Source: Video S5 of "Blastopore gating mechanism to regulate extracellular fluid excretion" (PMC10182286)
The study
The authors ask how the blastopore, a slit-like gap at the posterior end of the Xenopus laevis embryo, is kept shut or opened. The slit opens into the fluid-filled archenteron and is bordered by thick bands of tissue, the circumblastoporal collars (CBCs). They combine pressure measurements, physical perturbations and imaging.

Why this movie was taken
To test whether the two CBCs are held together by adhesion. At stage 14 a BSA-coated strip of aluminum foil (5 µm thick, about 100 µm wide; slit about 140 µm long) was inserted into the blastopore to separate them. Two embryos, vitelline membrane removed, are shown in lateral view: upper panel 'Foil-' (no foil), lower panel 'Foil+' (foil inserted). Green: embryonic cells (Alexa 488-dextran). Magenta: archenteron fluid (Alexa 568-dextran injected at stage 13-14). Widefield fluorescence, 2x objective, in viscous medium with 3% methyl cellulose. Each panel has a clock in minutes, ending at 240; zero is not the moment of foil insertion. The file opens with a title card. Frame interval not stated.

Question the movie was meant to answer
How do the labelled fluid and the embryo's shape behave over time with and without foil in the blastopore?

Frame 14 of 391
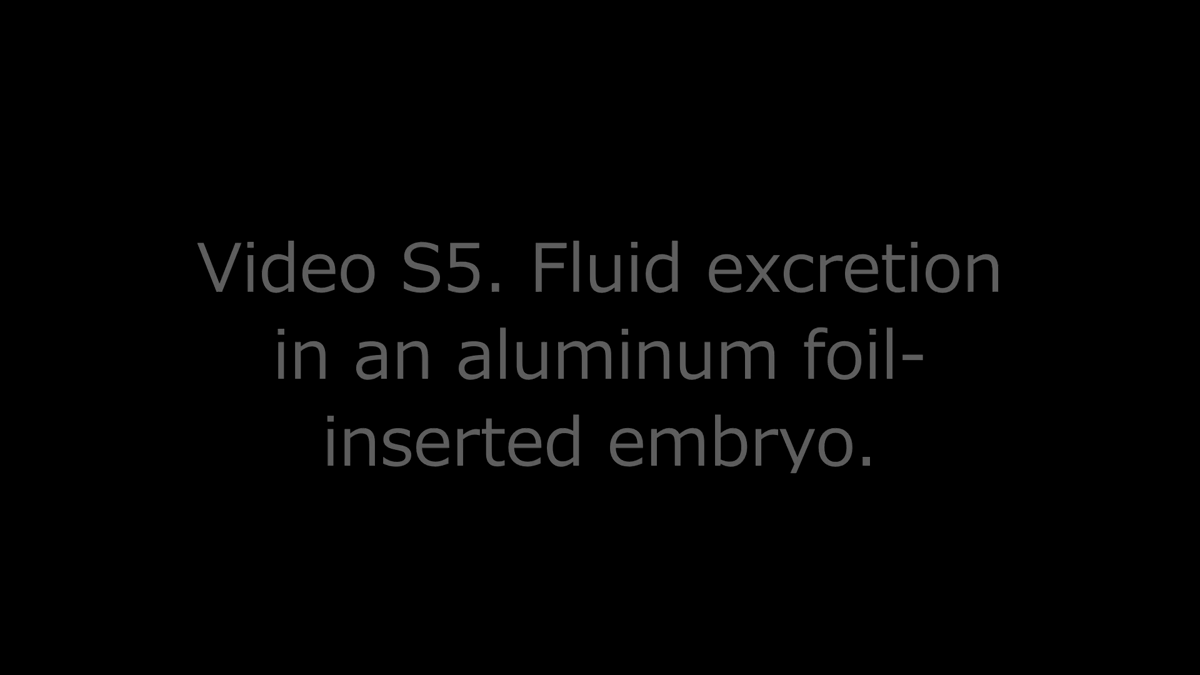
The embryo here, *Xenopus laevis* at early neurula, is a closed tissue shell around the archenteron, the fluid-filled primitive gut whose only route outside is the blastopore, a slit at the posterior end pinched between the two circumblastoporal collars. The archenteron fills partly with extracellular fluid that moves in from the blastocoel, and ion transport across the surrounding epithelium probably draws in more water, so the fluid sits under a small positive pressure; the same study measured about 10 Pa. That pressure can help inflate and shape the body, provided the posterior slit holds; if it gives way, fluid should escape and the embryo should shrink or change shape.

What keeps the slit shut is the open question. The collars could stick to each other through cell adhesion, or be pressed together by tension and compression in the surrounding tissue. A BSA-coated foil between them blocks direct contact over most of the slit's length, roughly 100 of 140 µm. If adhesion is essential, labelled archenteron fluid should leak early or continuously; if squeezing suffices, the collars should still seal around the foil and retain it.

The embryos' state cannot be read yet: only the title card is showing. Its words "fluid excretion" announce that fluid leaves the foil-inserted embryo, but not when, how fast, or whether the control does the same.

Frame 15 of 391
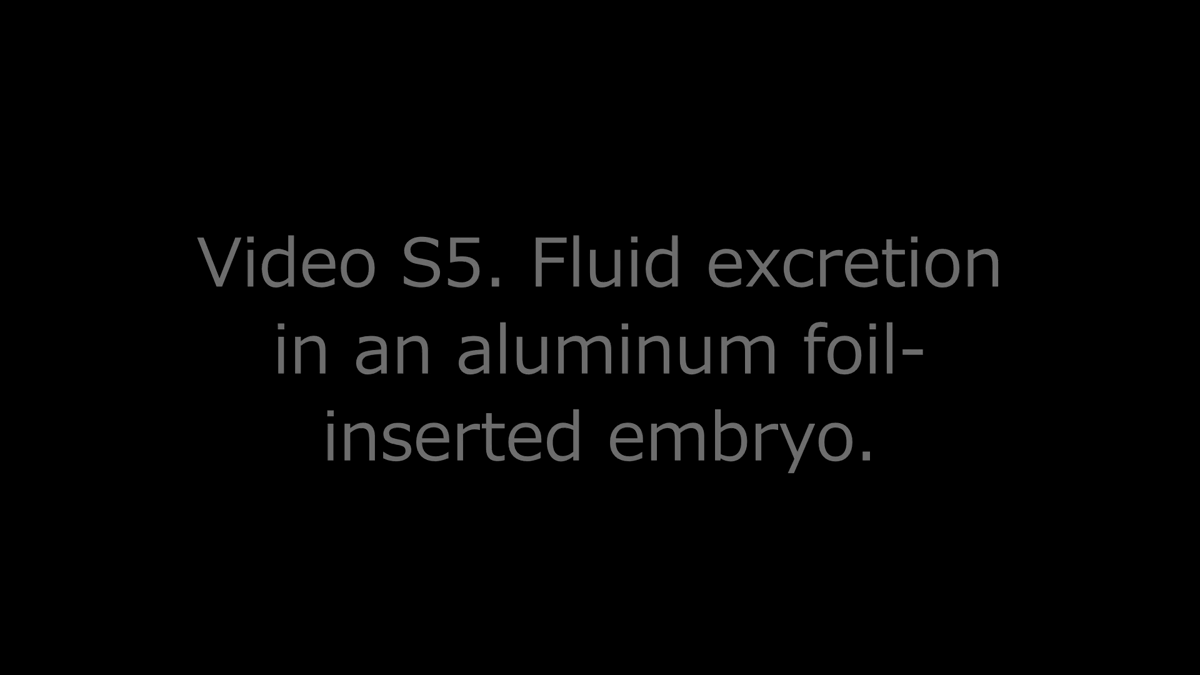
Neither embryo is visible yet, because the title card is still up. This interval therefore says nothing about whether the collars hold the archenteron fluid in or how the embryos' shape is changing.

One limit on the earlier prediction is worth setting before the embryos appear: the foil spans about 100 µm of a 140 µm slit, so the collars could still touch and adhere along the remainder. Retained fluid would therefore show that adhesion along most of the slit is dispensable, but would not rule out every contact. Leakage would be ambiguous too, since fluid might escape through gaps at the foil's edges even if the collars are squeezing normally. The timing should help: a steady leak would suggest a failed seal, while retention broken by sudden release would suggest a seal that holds until pressure overcomes it or the collars relax.

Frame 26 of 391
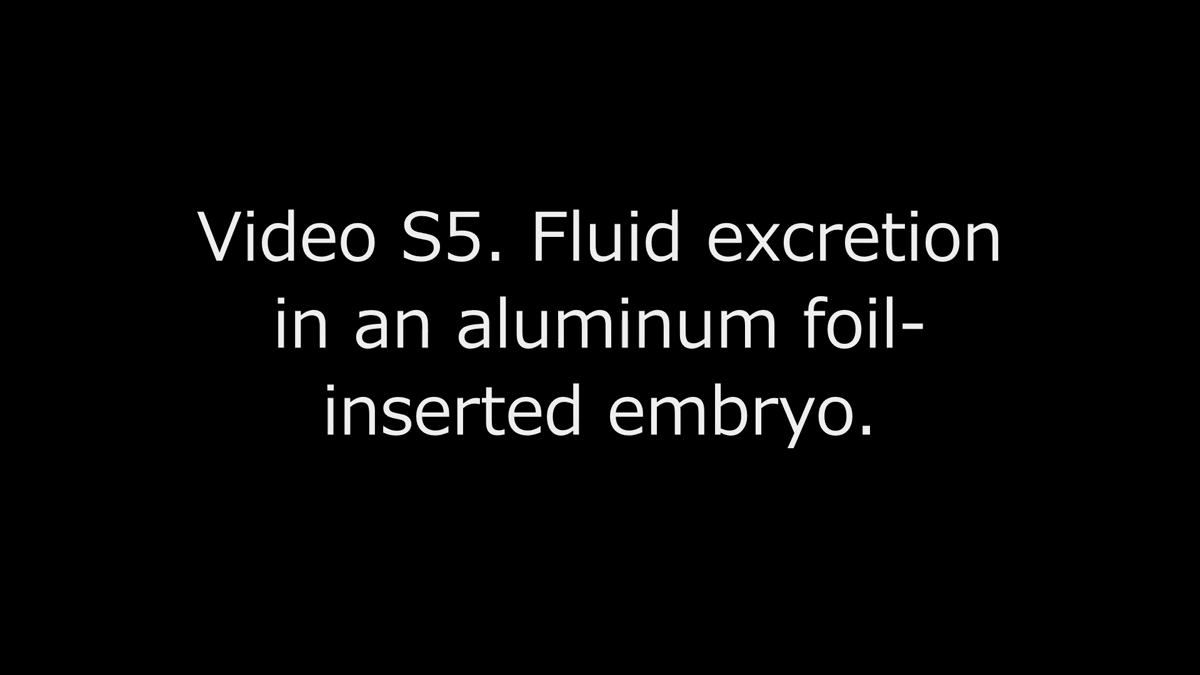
Neither embryo has appeared, since the title card is still up, so this interval adds no evidence about the collars, the archenteron fluid or embryo shape.

One point about the tracer will help once they do. Dextran is too large to cross cell membranes readily, so labelled fluid outside an embryo would most likely mean bulk flow through an opening, not water seeping through the epithelium. The viscous methyl cellulose medium should slow its dispersal, so expelled fluid would probably linger near the blastopore and mark where it came out. Lingering signal outside would therefore not by itself show that the slit is still open. A drop in archenteron signal together with a change in embryo shape would be better evidence of release.

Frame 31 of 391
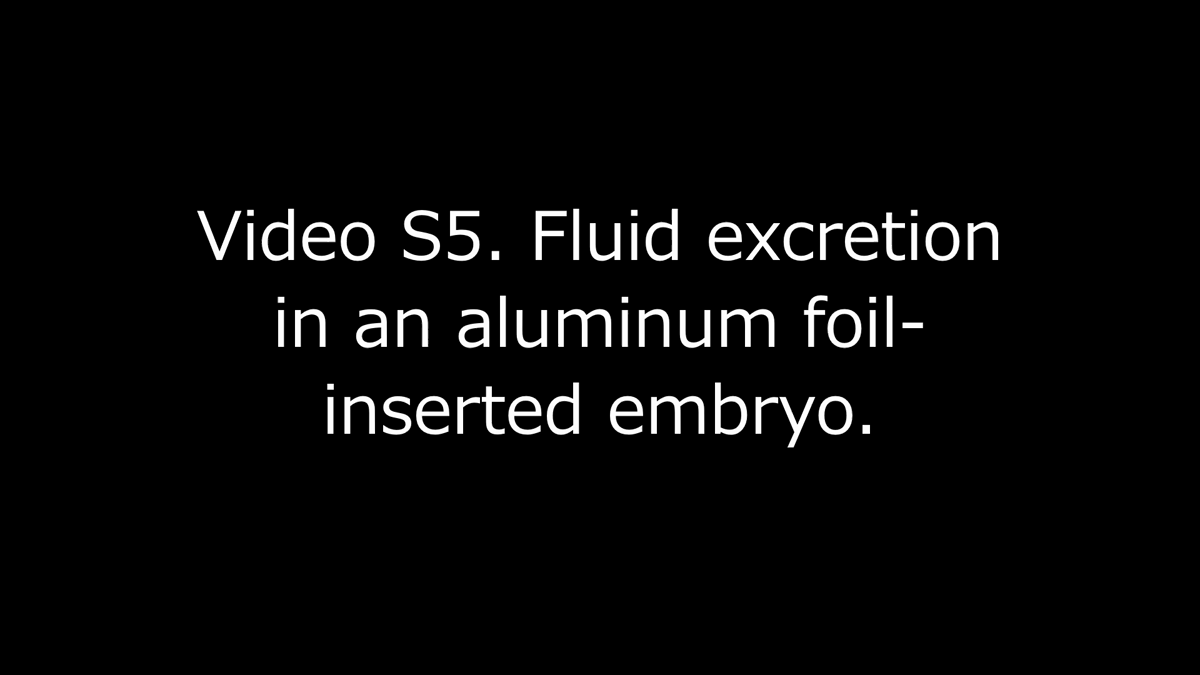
The embryos are still hidden behind the title card, so this interval shows nothing about the collars' seal, the archenteron fluid or body shape, and the earlier predictions stand untested.

One expectation needs refining before they appear. I treated release as a sign that the seal had failed, but the control matters here: if the intact embryo also expels fluid from time to time, the blastopore would be acting more like a relief valve, and release from the foil-inserted embryo need not mean the foil broke anything. The useful comparison is then whether both embryos hold fluid between releases, and whether they let it go in a similar pattern. With one embryo per condition, a modest difference in timing could simply be variation between embryos.

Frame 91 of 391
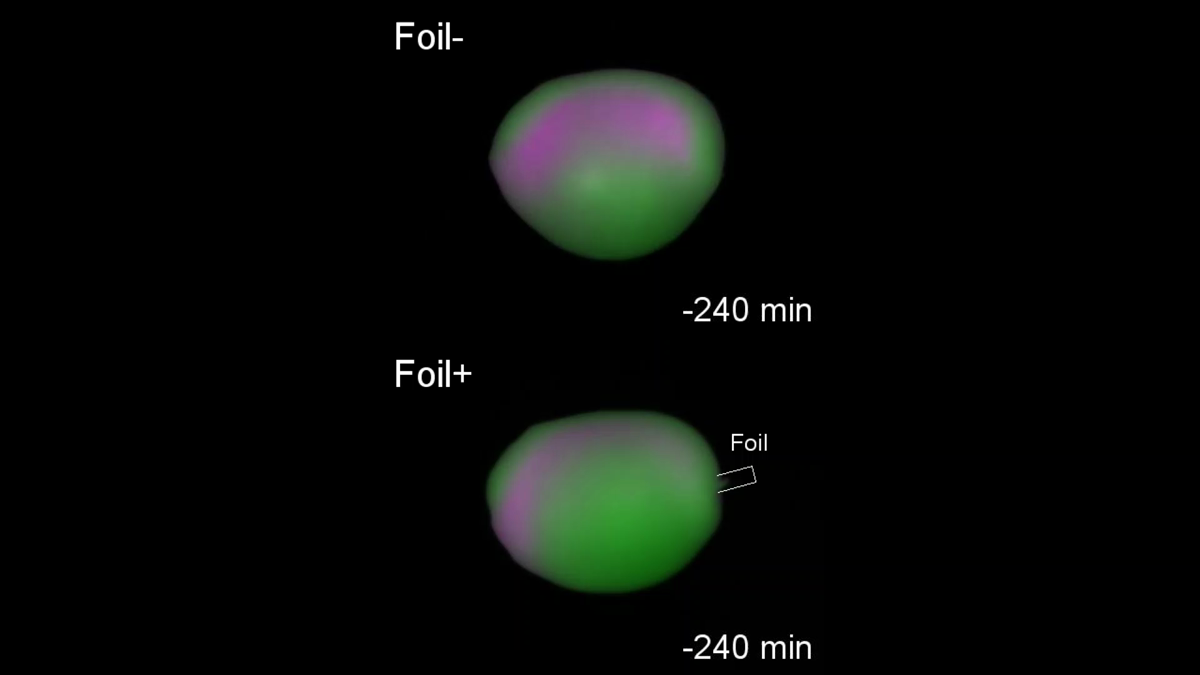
Both embryos hold labelled fluid in the archenteron at the first time point, so the foil has not emptied the gut. In each, fluid lies as a crescent beneath the dorsal wall, over the unlabelled-by-tracer mass of yolky endoderm on the ventral side. The foil marks the posterior end, and no labelled plume surrounds it, so the collars are probably sealing well enough around the strip to prevent obvious bulk leakage.

The foil-bearing embryo has a thinner, dimmer crescent, strongest toward the head, whereas the control's fluid is bright along most of the dorsal side. Some fluid may have escaped during insertion, but a smaller injected dose, a slight tilt or a less inflated archenteron would look the same. Starting brightness is therefore a poor comparison; each embryo is best followed against itself.

The clock starts at −240 min, so zero is probably aligned to a later event, perhaps fluid release. With only one time point, retention over time remains untested.

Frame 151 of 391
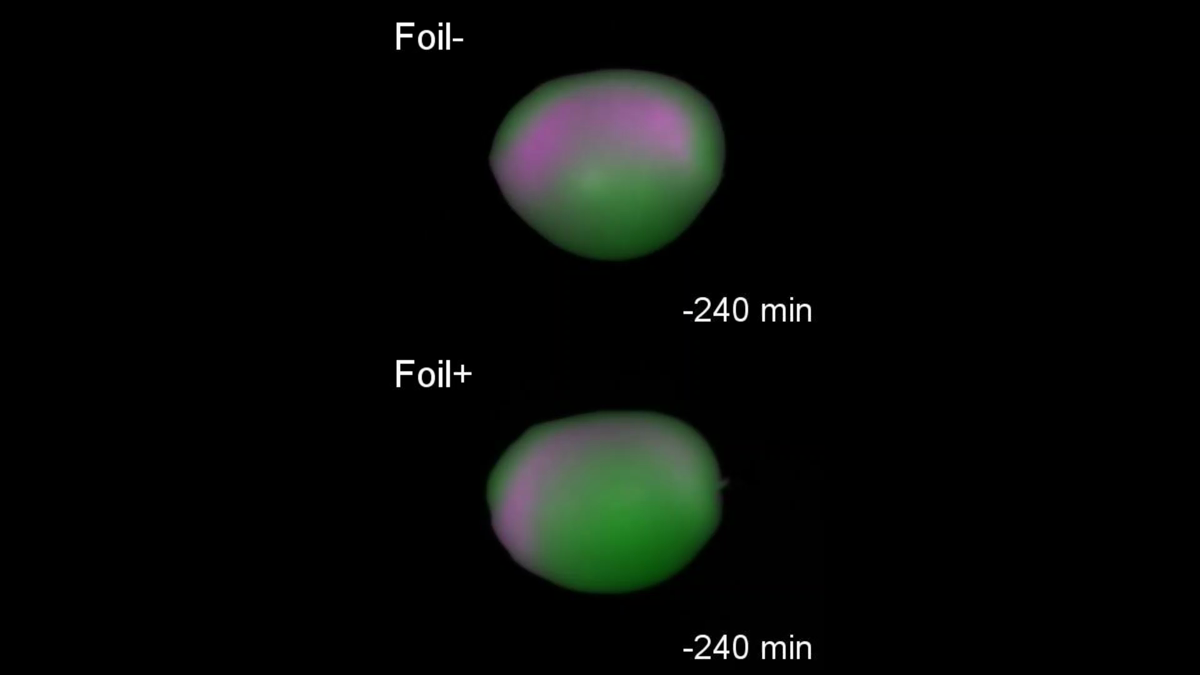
Neither embryo has had time to change: both clocks still read −240 min, so this is the same moment held on screen, and the unchanged outlines and archenteron fluid say nothing yet about how long the collars can hold a seal.

With the foil's outline annotation gone, a short, faint projection stands out at the posterior end of the foil-bearing embryo. It sits where the strip was marked, so it is probably the exposed foil scattering light rather than a jet of fluid. The labelled fluid remains inside, mostly toward the head, with no obvious plume around the strip. That fits collars closing around the foil, although widefield imaging at this magnification could miss a slow or very small leak.

The real test comes once the clock advances: a seal made by squeezing should keep the fluid in despite the foil, whereas a seal dependent on adhesion should let the crescent fade steadily.

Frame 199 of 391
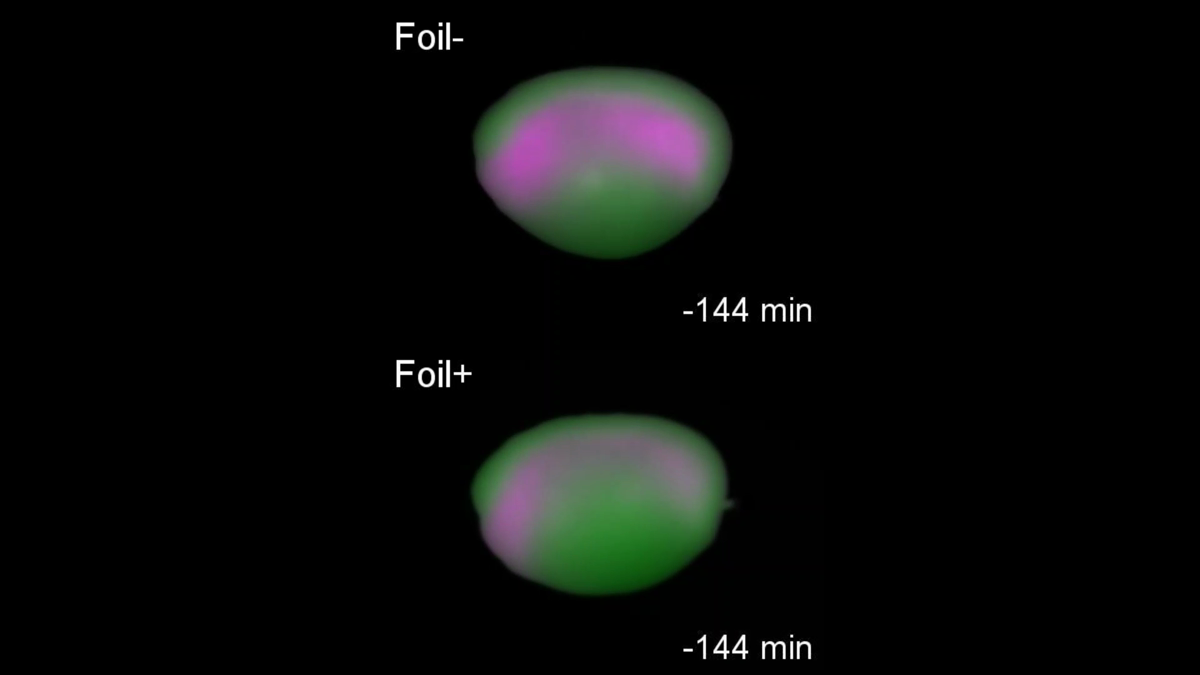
Both embryos lengthen along the head-to-tail axis while holding their archenteron fluid, so over these 96 minutes the collars appear to seal with the foil between them. Each gains about a tenth in length with little change in height, and the head end begins to bulge over the ventral side. In *Xenopus* neurulae, convergent extension of the dorsal tissues drives such elongation, and it proceeds here at a similar, steady pace with or without foil.

The fluid signal inside both embryos rises by about the same amount, roughly a quarter. Since no tracer is being added, a shared cause such as less light lost in thinning or shifting overlying tissue is likely, and the rise cannot be read as new fluid. In the control the whole crescent brightens, its two ends somewhat more than its middle. In the foil-bearing embryo the posterior arm gains most, about a third, so fluid is probably spreading back toward the collars, with no plume or collapse there, which weakens the steady-leak prediction. The foil shifts slightly ventrally, probably as extending dorsal tissue carries the blastopore with it, although slight rotation could contribute.

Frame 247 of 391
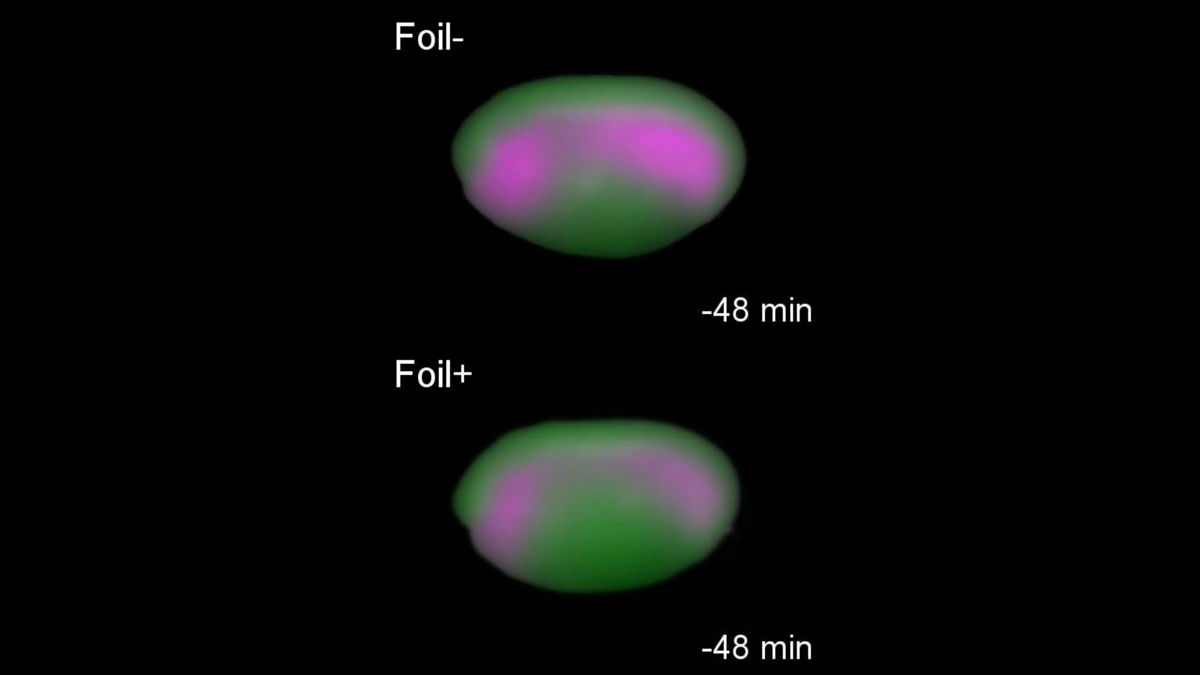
Both embryos continue extending their body axis while keeping the archenteron fluid inside, so the collars now appear to have held a seal around the foil for over three hours. Each lengthens by another eighth or so in 96 minutes, at a steady pace, while becoming slightly shallower and flatter along the back. This still fits convergent extension, and the stiffening notochord known from *Xenopus* at these stages may help straighten the dorsal side.

The fluid signal now shifts toward the tail rather than to both ends. In the control the posterior pocket brightens by about a tenth while the anterior and mid-trunk signal gains only a few percent; with foil, the posterior arm gains nearly a fifth and the anterior one does not change. The tracer-free dorsal layer thickens in both, probably as neural and axial tissues thicken and the cavity beneath is displaced. Fluid is therefore probably collecting right beside the collars, still with no plume or collapse, which argues further against a steady leak.

The lit stub beside the foil fades and moves ventrally, probably because growing posterior tissue carries the slit and strip with it. Most of the strip is dark against the dark medium, so the fading need not mean that the strip is slipping inward.

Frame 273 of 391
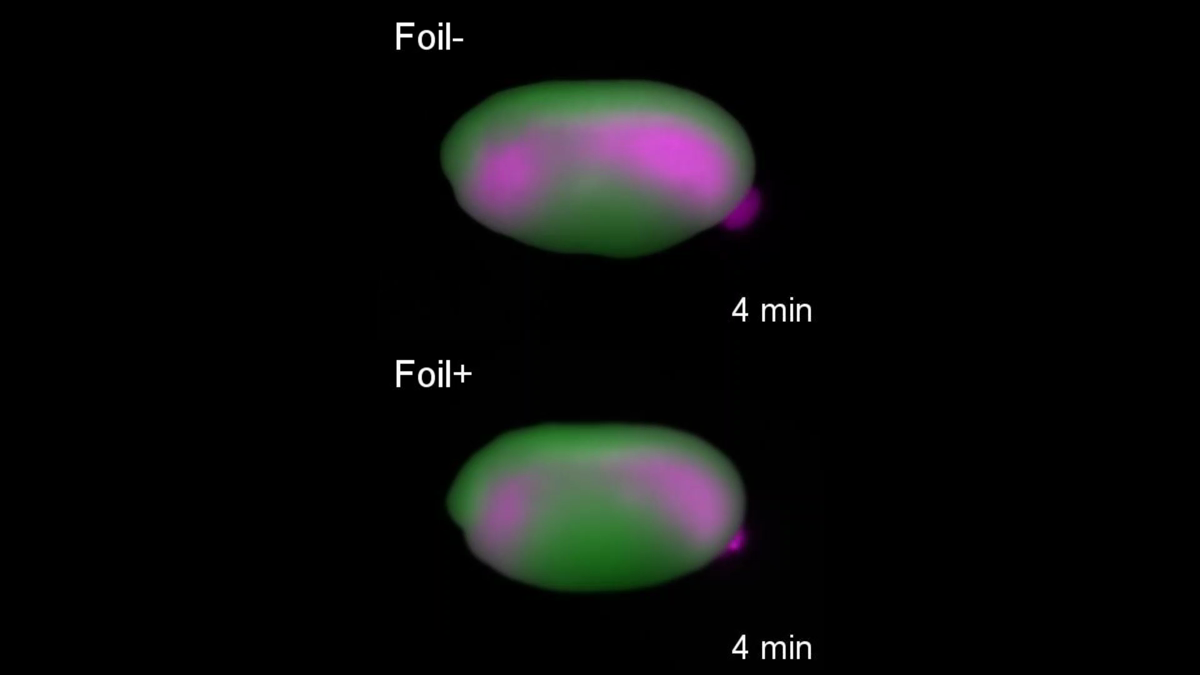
Both embryos now let archenteron fluid out at the posterior end, so release is a behaviour of the intact blastopore too, not evidence that the foil broke the seal. The control shows no droplet at 0 min, a faint one at 2 min and a compact one at 4 min, so after hours of retention its slit opens over about two minutes. Either pressure exceeded what the collars could resist, or their closure weakened. These images cannot separate the two, but the same study measured pressure steady at about 10 Pa before and during excretion, which favours weakening.

The foil-bearing embryo starts differently. A point of tracer appears beside the strip at about −40 min and brightens steadily up to 0 min, before swelling into a bead by 4 min. The earlier lit stub there had the neutral look of scattered light, whereas this point carries the tracer's own signal, so it is probably a slow, slight seep along the foil. It does not visibly empty the archenteron, so the seal around the strip is imperfect in this last stretch but still holds nearly all the fluid.

Zero appears aligned to release, possibly separately for each embryo, so matching clocks do not prove matching timing. Both archenterons stay largely filled and both bodies keep lengthening, while the anterior pockets dim and the posterior ones brighten, consistent with fluid moving toward the collars. Adhesion along most of the slit therefore seems dispensable for holding nearly all the fluid until release.

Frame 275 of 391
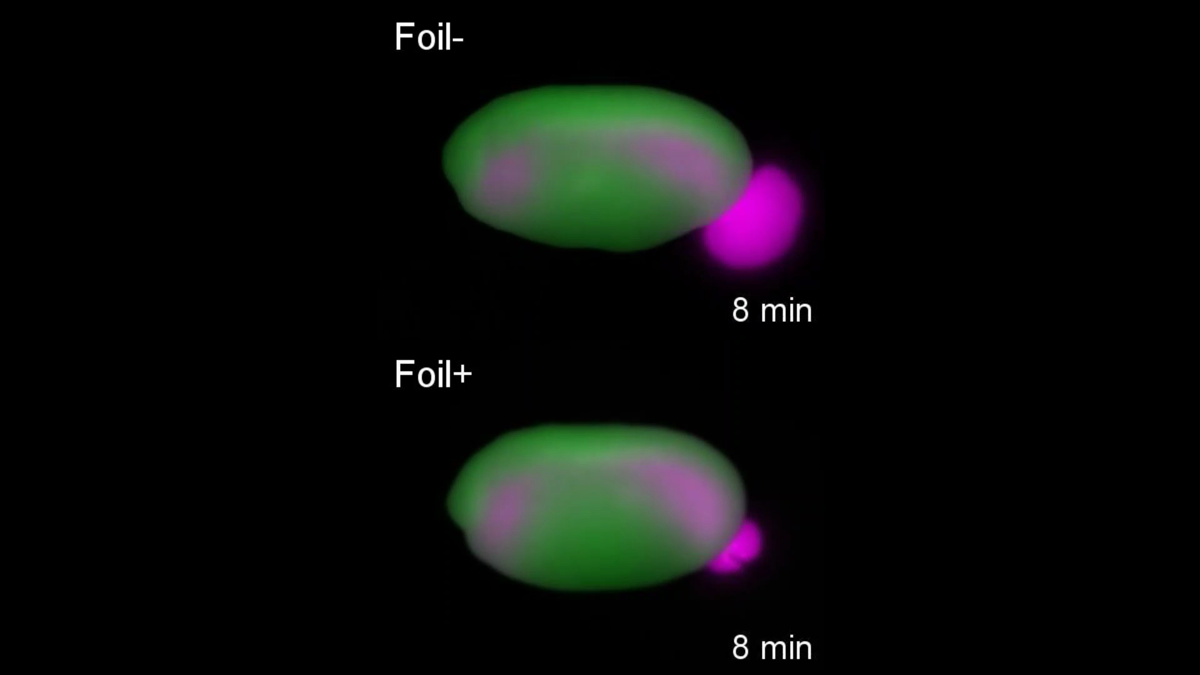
The control embryo now discharges much of its archenteron fluid through the blastopore. In four minutes its small droplet swells to roughly a tenth of the embryo's apparent size by volume, at a fairly steady rate, while the anterior and posterior pockets dim together. The two pockets are therefore probably still connected and draining as one cavity. The body loses about 6% of its height but almost no length, so the pressurised wall probably sinks inward as fluid leaves, while the extended axis resists shortening. The slit evidently stays open for minutes rather than resealing at once.

The foil-bearing embryo releases more slowly: its bead also keeps growing, but its archenteron dims only slightly and its outline holds. A dark line divides the bead, probably the foil with fluid emerging on both sides. The smaller outflow could reflect obstruction by the foil, lower starting pressure or less fluid; one embryo cannot distinguish these.

